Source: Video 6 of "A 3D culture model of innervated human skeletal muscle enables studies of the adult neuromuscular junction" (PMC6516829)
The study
The authors mix human muscle progenitors with clusters of motor neurons made from human pluripotent stem cells in a fibrin/Geltrex gel anchored at both ends, let the muscle cells differentiate into fibers, and study contacts between nerve and muscle.

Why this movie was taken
It tests a 3D co-culture at day 14. Only the muscle cells were transduced with the calcium sensor GCaMP6 (green, brighter when calcium rises), under a muscle-specific promoter. The same tissue is treated with HBSS saline (control), then 50 µM L-glutamate (used to excite motor neurons), then 10 µM acetylcholine (acts directly on muscle receptors). Single epifluorescence view; white dashed lines outline the muscle tissue, yellow dotted ovals the motor neuron clusters. The methods give 4X magnification, 12 frames per second and 37°C; no clock or scale bar is visible in the two frames seen, and playback speed and the times of additions are not stated.

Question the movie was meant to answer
Does muscle fiber calcium change under each treatment and, if so, where in the tissue relative to the motor neuron clusters?

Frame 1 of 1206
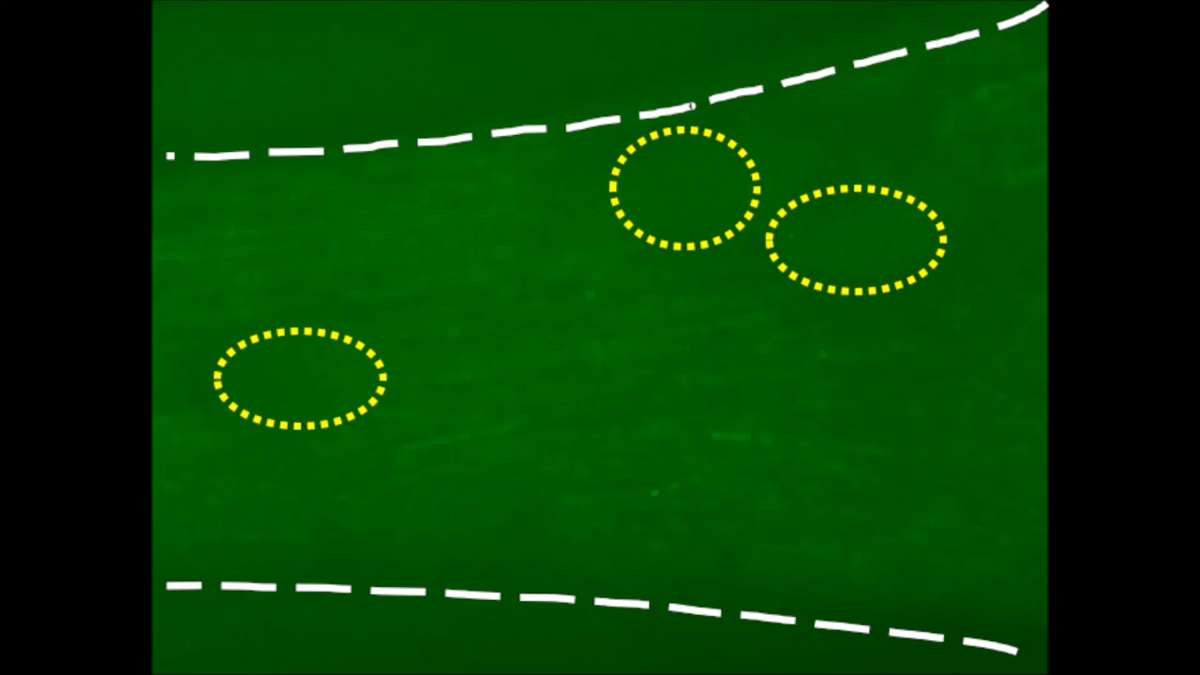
The muscle fibers in this day-14 tissue are at or near resting calcium, with their GCaMP6 barely brighter than the background outside the tissue border. Faint parallel streaks run along the tissue between its two anchored ends, as expected for multinucleated fibers that fused and aligned along the line of tension. One short fiber segment in the middle of the tissue is slightly brighter, which could be higher resting calcium or simply more sensor. The three motor neuron clusters lack streaks but show the same diffuse glow as the muscle around them. Only muscle carries the sensor, so this is probably stray light, and it says nothing about whether the neurons fire.

In a working neuromuscular junction, a motor neuron spike releases acetylcholine, which opens nicotinic receptors on the fiber. The resulting depolarization triggers calcium release from the sarcoplasmic reticulum, which drives contraction and would brighten GCaMP6. Glutamate should excite the neurons, so fibers that light up afterwards were probably driven through synapses, most likely within axon reach of the clusters, provided glutamate does not act on muscle directly. Acetylcholine bypasses the nerve and shows which fibers can respond at all. No treatment is labelled yet, so this is presumably the untreated baseline, though one instant cannot exclude spontaneous twitches.

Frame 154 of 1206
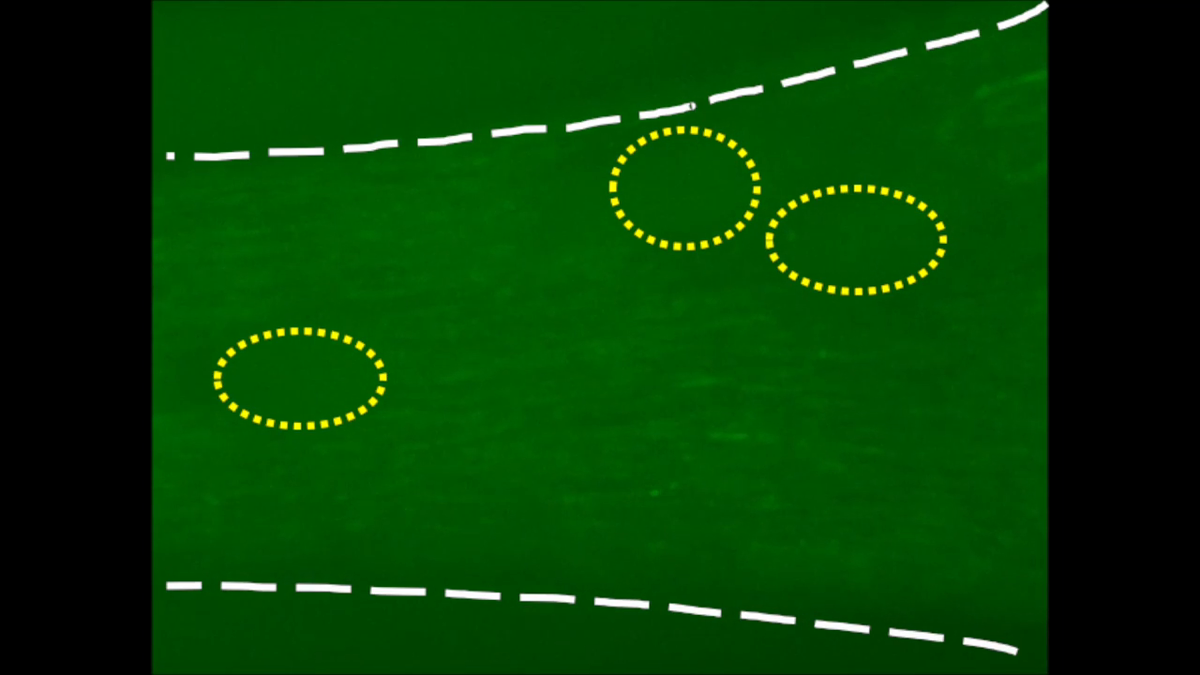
Most muscle fibers stay close to resting calcium throughout this interval, about 13 s if every frame was kept at 12 frames per second, but single fibers fire briefly on their own. A short mid-tissue segment brightens around frame 22, again near 37 and again at 121, fading within about a second each time. A longer fiber between the narrower-end cluster and the paired clusters joins it at frame 37. A short segment at the narrower end flashes at frame 67.

The longest event comes at frame 118, when a fiber that reaches the border of the narrower-end cluster brightens along its length within three frames, peaks at 121 and decays over about a second. The tissue does not move and neighboring streaks stay unchanged, so these are calcium transients rather than a focus shift. Such a fast rise along a long fiber fits a propagated action potential followed by release from the sarcoplasmic reticulum.

The source could be the muscle itself or spontaneous firing of a motor neuron; contact with a cluster border makes the second plausible for one fiber but does not show it. There is no tissue-wide rise and no group response around the clusters.

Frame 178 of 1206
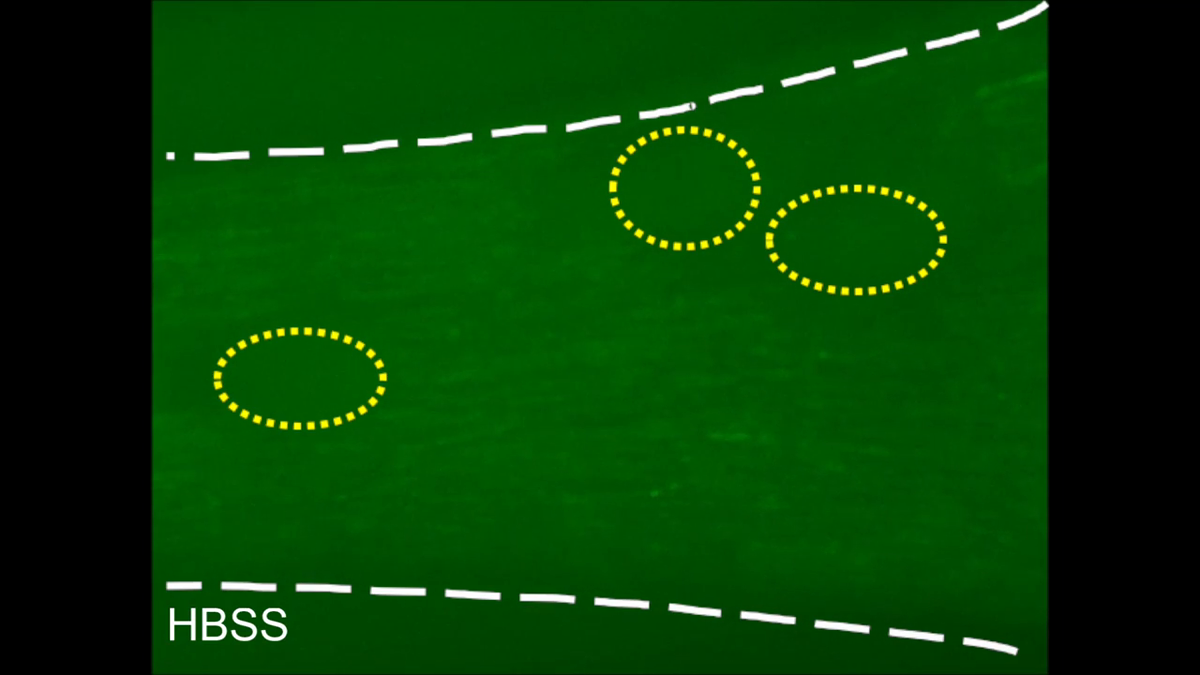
The muscle fibers show no coordinated calcium response in the roughly 2 s after the HBSS label appears (frame 157), if playback matches acquisition. HBSS contains no transmitter, so this treatment tests whether adding fluid alone, through mechanical disturbance or a small ionic change, would open channels or make the neurons fire. Nothing in the tissue or the surrounding light changes when the label comes on, so the fluid may not have reached the tissue yet, and the lack of response is weak evidence.

Two short fiber segments at the narrower end, one on either side of the cluster there, brighten within about a quarter of a second of each other around frames 169 to 172. The stronger one has nearly faded by frame 178. It is the same segment that flashed at frame 67, before any label, so it is probably a spontaneously active fiber rather than a saline responder. Fibers around the paired clusters stay at rest. A delayed response is not yet excluded.

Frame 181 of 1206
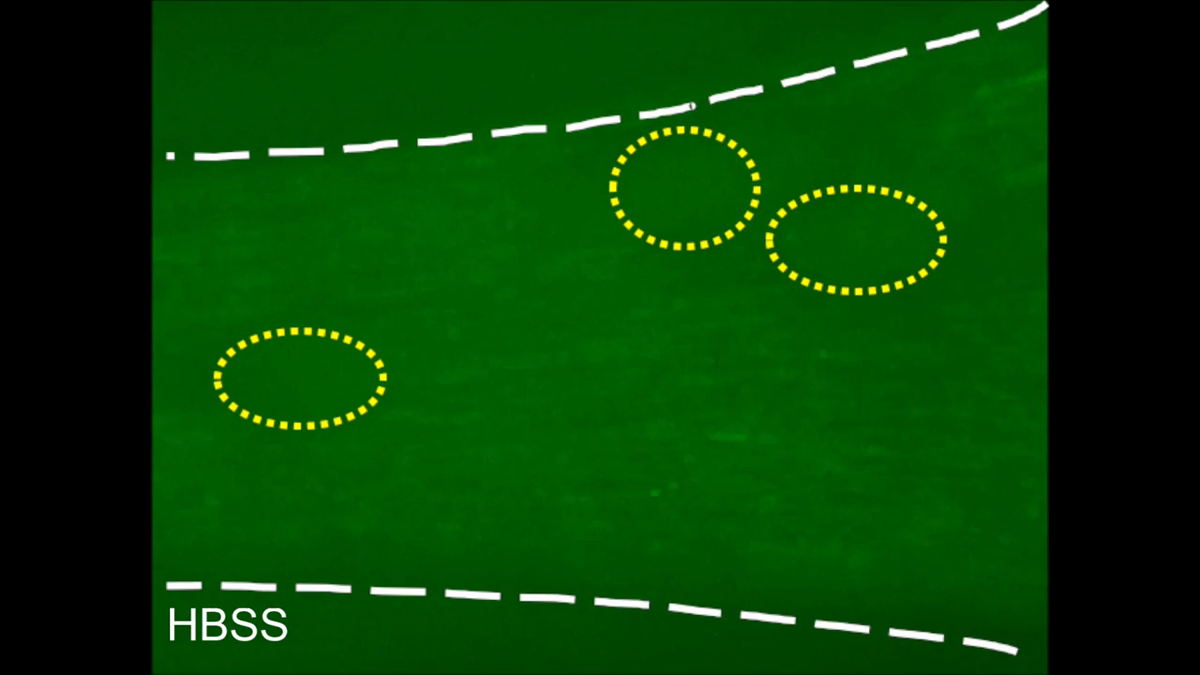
The muscle fibers stay near resting calcium over these three frames, about a quarter of a second at the acquisition rate, even though the tissue becomes slightly and evenly brighter. The lift is about the same in muscle, over the sensor-free motor neuron clusters and outside the opposite edge, while the area outside the other edge dims a little. No fiber stands out and the fine streaks keep their pattern and position, so this is a change in light path rather than calcium release.

The saline probably reaches the well at this moment, disturbing the liquid above the tissue, rather than when the label first appeared. If so, this is the true start of the saline test. The first instant of fluid disturbance does not by itself make fibers fire, and a response over the next seconds remains possible.

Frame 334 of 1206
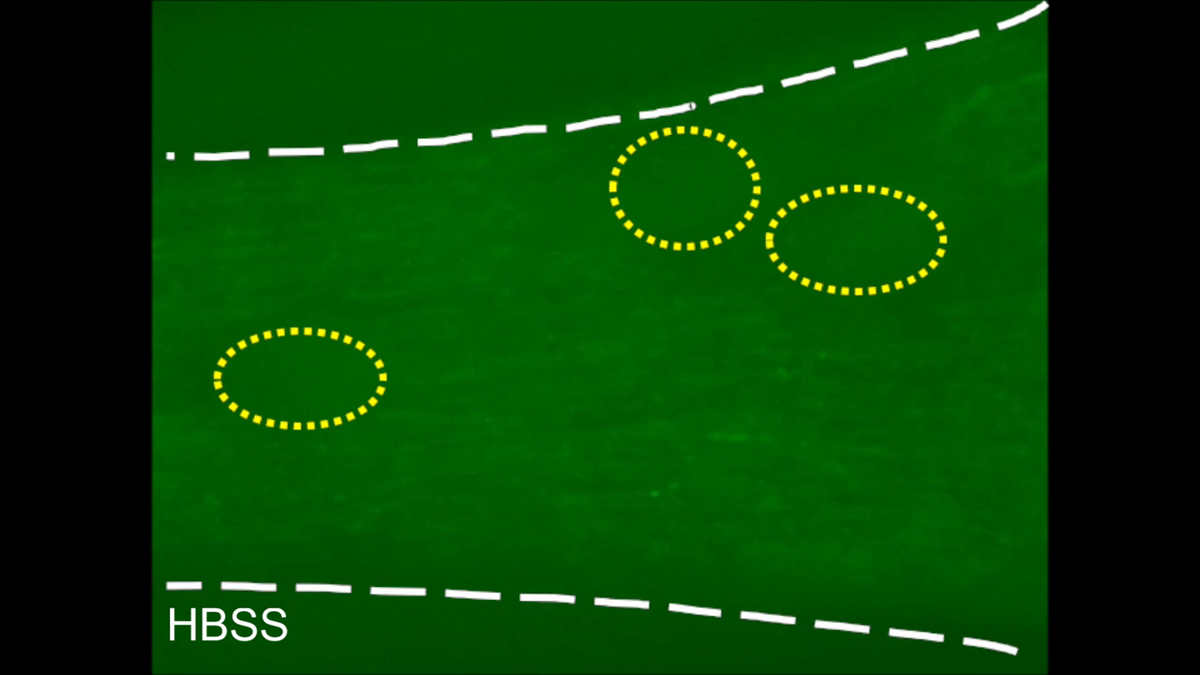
A minority of muscle fibers fire during saline, and several do so repeatedly before the tissue quiets. From about frame 191, roughly a second after the even brightening that probably marks fluid arrival, thin fibers between the narrower-end cluster and the nearby tissue edge brighten, along with some at the wider end and a few in mid-tissue. At the peak near frame 202 only about 1% of the tissue area is active.

A short segment at the narrower end peaks near frames 202, 217, 229, 262 and 298, its partner closer to the cluster near 211 and 229, and a wider-end fiber at 199, 211, 223, 241 and 277. Each pulse lasts about a second, so these are separate calcium transients rather than one prolonged release, and focus change cannot explain them. Fluid disturbance probably triggered the burst, acting on muscle or on nerve, because it follows arrival closely; spontaneous activity may add to it. Small round spots also come and go, perhaps unfused cells or drifting material.

Fibers around the clusters show no group response, and the tissue is quiet by frame 334. Glutamate must exceed this patchy activity.

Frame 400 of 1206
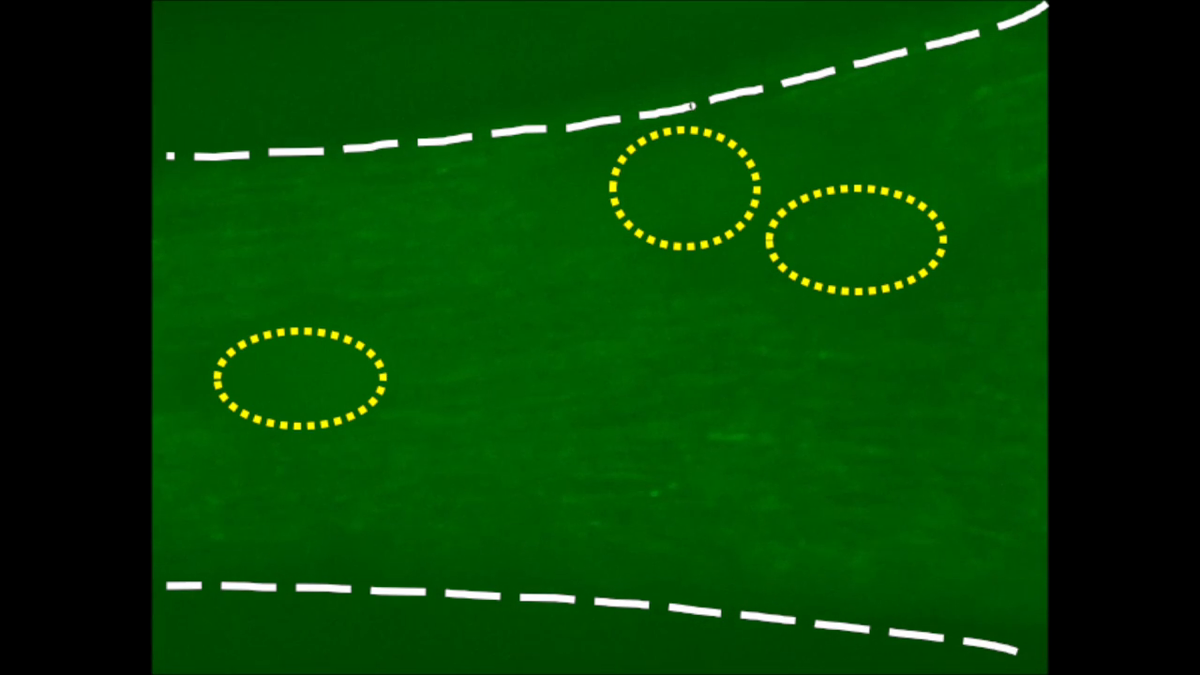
One muscle fiber releases calcium on its own while its neighbors stay at rest. A thin, slightly curved segment in the half of the tissue away from the paired motor neuron clusters brightens by frame 345, stays bright through frame 367, weakens afterwards and has nearly gone by frame 400. The persistent bright segment nearby hardly changes, so a focus shift is unlikely. At 12 frames per second the signal lasts at least 2 s, too long for one twitch and more like repeated or sustained release from the sarcoplasmic reticulum. It begins about 15 s after the HBSS label appeared, so spontaneous activity is more likely than a fluid disturbance. Nerve input to this fiber cannot be excluded, because the neurons carry no sensor.

Fibers around all three clusters remain near resting calcium. The label is gone by frame 367, so the marked saline period ends with only weak, patchy responses. This sets the background that a glutamate response must exceed; no glutamate addition is marked yet.

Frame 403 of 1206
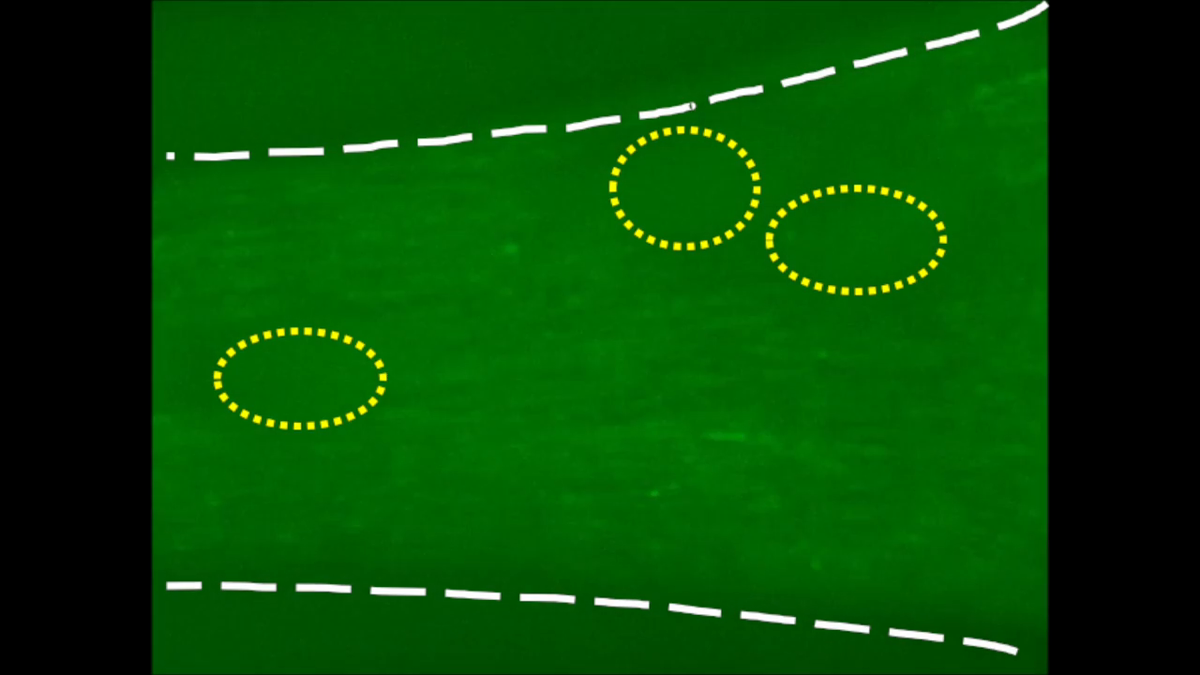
The muscle fibers do not start a coordinated calcium response here, although the whole tissue becomes brighter within about two frames (under 0.2 s at the acquisition rate). The area outside the tissue and the sensor-free motor neuron clusters brighten by about as much as the muscle, which calcium in muscle could not cause. The fine pattern also changes at once: some faint segments vanish, while a small spot between the narrower-end cluster and the paired clusters appears. This is most likely a cut to a new recording, perhaps the one before glutamate, or a change in illumination.

The persistent mid-tissue segment and the small spot near it stay in place, so this is the same tissue with little net movement. Mid-tissue gains slightly more than elsewhere, so a small difference in resting calcium or focus between recordings is possible. With no treatment label, this level is best taken as a new baseline for judging any glutamate response.

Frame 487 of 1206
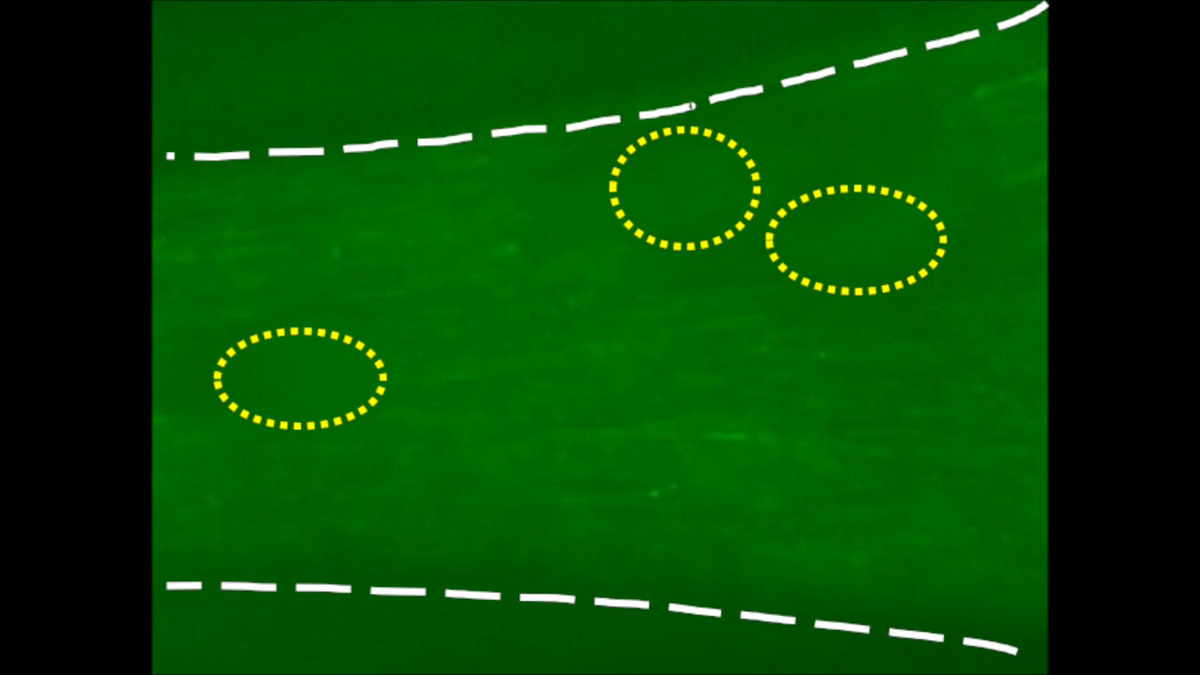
Several separate muscle fibers fire one brief calcium transient together while most of the tissue stays at rest. The largest lies between the narrower-end cluster and the nearby tissue edge and lights up over nearly a third of the visible tissue length. It is dark at frame 454 and bright along that whole stretch by 457, peaks at 460 and is almost back to rest by 475. A shorter fiber beside it and a distant one at the wider end, beyond the paired clusters, rise in the same three frames.

The whole stretch rises within about 0.25 s, which favors a propagated action potential over a slow internal calcium wave. Focus shift is unlikely, because neighboring detail does not change. The simultaneous onset in fibers far apart suggests a shared trigger, such as one motor neuron or linked neurons, but chance or a mechanical cue could also align them.

The narrower-end segment that fired earlier flashes again around frame 475. No treatment label is present, so this is probably spontaneous. Glutamate must recruit more fibers than this.

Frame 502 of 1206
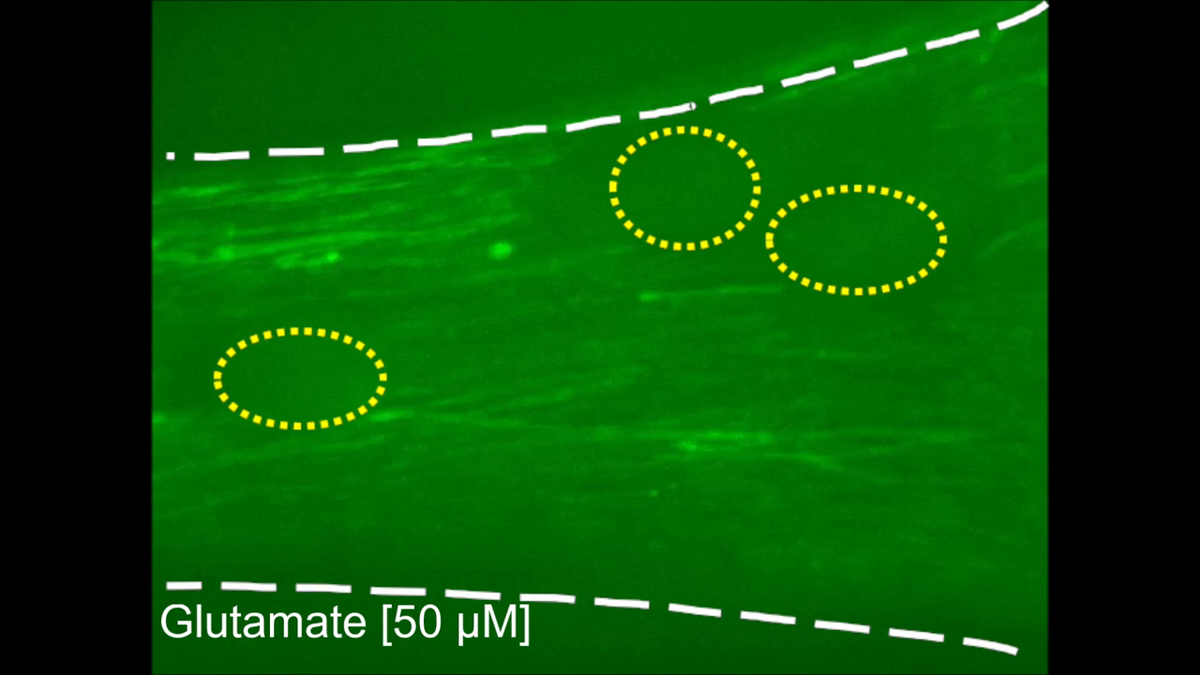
Groups of muscle fibers raise their calcium together within about half a second of glutamate apparently reaching the well. The light over tissue, clusters and bath jumps at frame 490, as expected for added fluid, and the label follows by 493. By frame 496 GCaMP6 brightens in a band of parallel fibers between the narrower-end cluster and the nearby edge, including most of the long fiber that fired spontaneously at 460. It also brightens in the long fiber reaching that cluster's border, the one that fired at frame 121. By frame 502 fibers in mid-tissue and near the paired clusters have joined, while the opposite edge stays near rest.

Glutamate probably makes motor neurons fire and release acetylcholine onto these fibers. That the first responders were already spontaneously active suggests they are the most excitable or the best innervated. The strongest band is near a cluster but not against it, and axons are invisible here. Saline also weakly excited this band, so fluid disturbance may contribute. In a muscle-only tissue from the same study, glutamate produced only a few scattered flashes, which argues against direct action on muscle.

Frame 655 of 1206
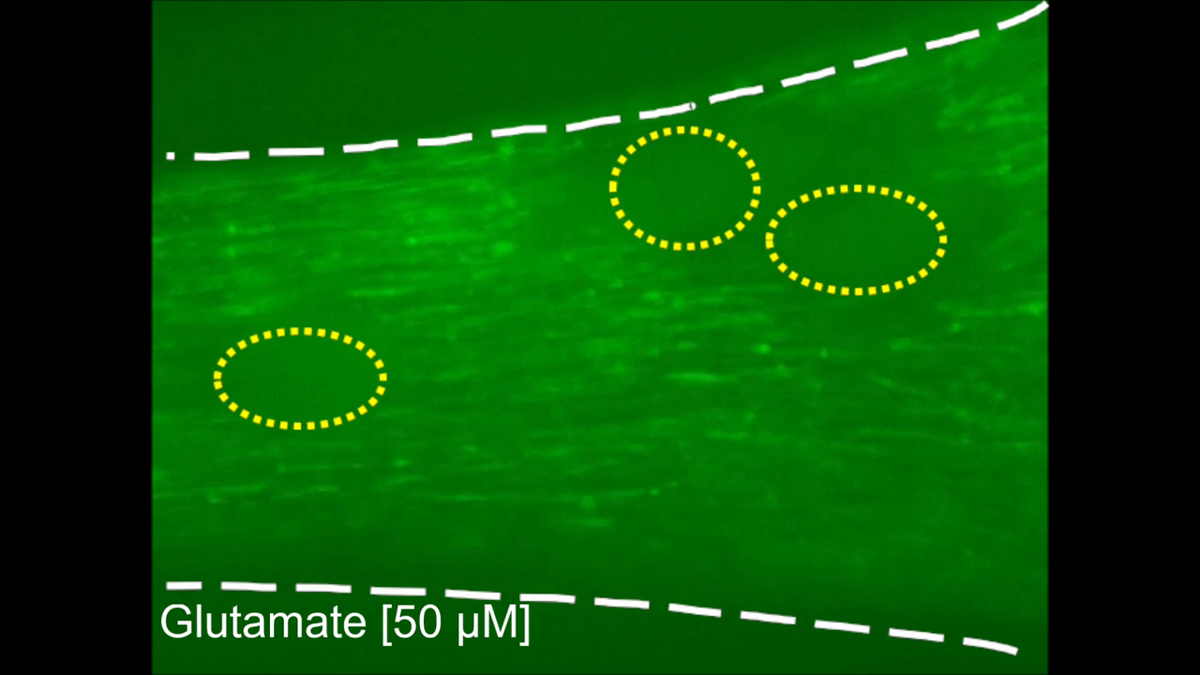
Glutamate drives a broad muscle response in which many fibers fire again and again rather than staying steadily high. By about frame 526 roughly 11% of the tissue area is clearly active, about ten times the saline peak, with fibers between the clusters, in mid-tissue and beyond the paired clusters. The average GCaMP6 level peaks near frame 545, is still high at about 580, then falls to roughly half the active area by 655.

Single fibers show separate pulses about 2 to 2.5 s apart, each rising in about 0.5 s and decaying over about a second, so pumps clear much of the calcium between them. The fiber at the narrower-end cluster's border gives only two pulses, near frames 499 and 520, while others begin their train as late as 560. Neighboring fibers pulse out of step, so one synchronized burst from a cluster is not driving them all; different motor neurons or each fiber's own recovery probably sets the rhythm.

The response spans the cluster-bearing region and stays weak along the opposite edge, which fits limited axon reach. Poorer focus, less sensor or less responsive muscle there could look the same. The gap around the paired clusters may simply lack muscle.

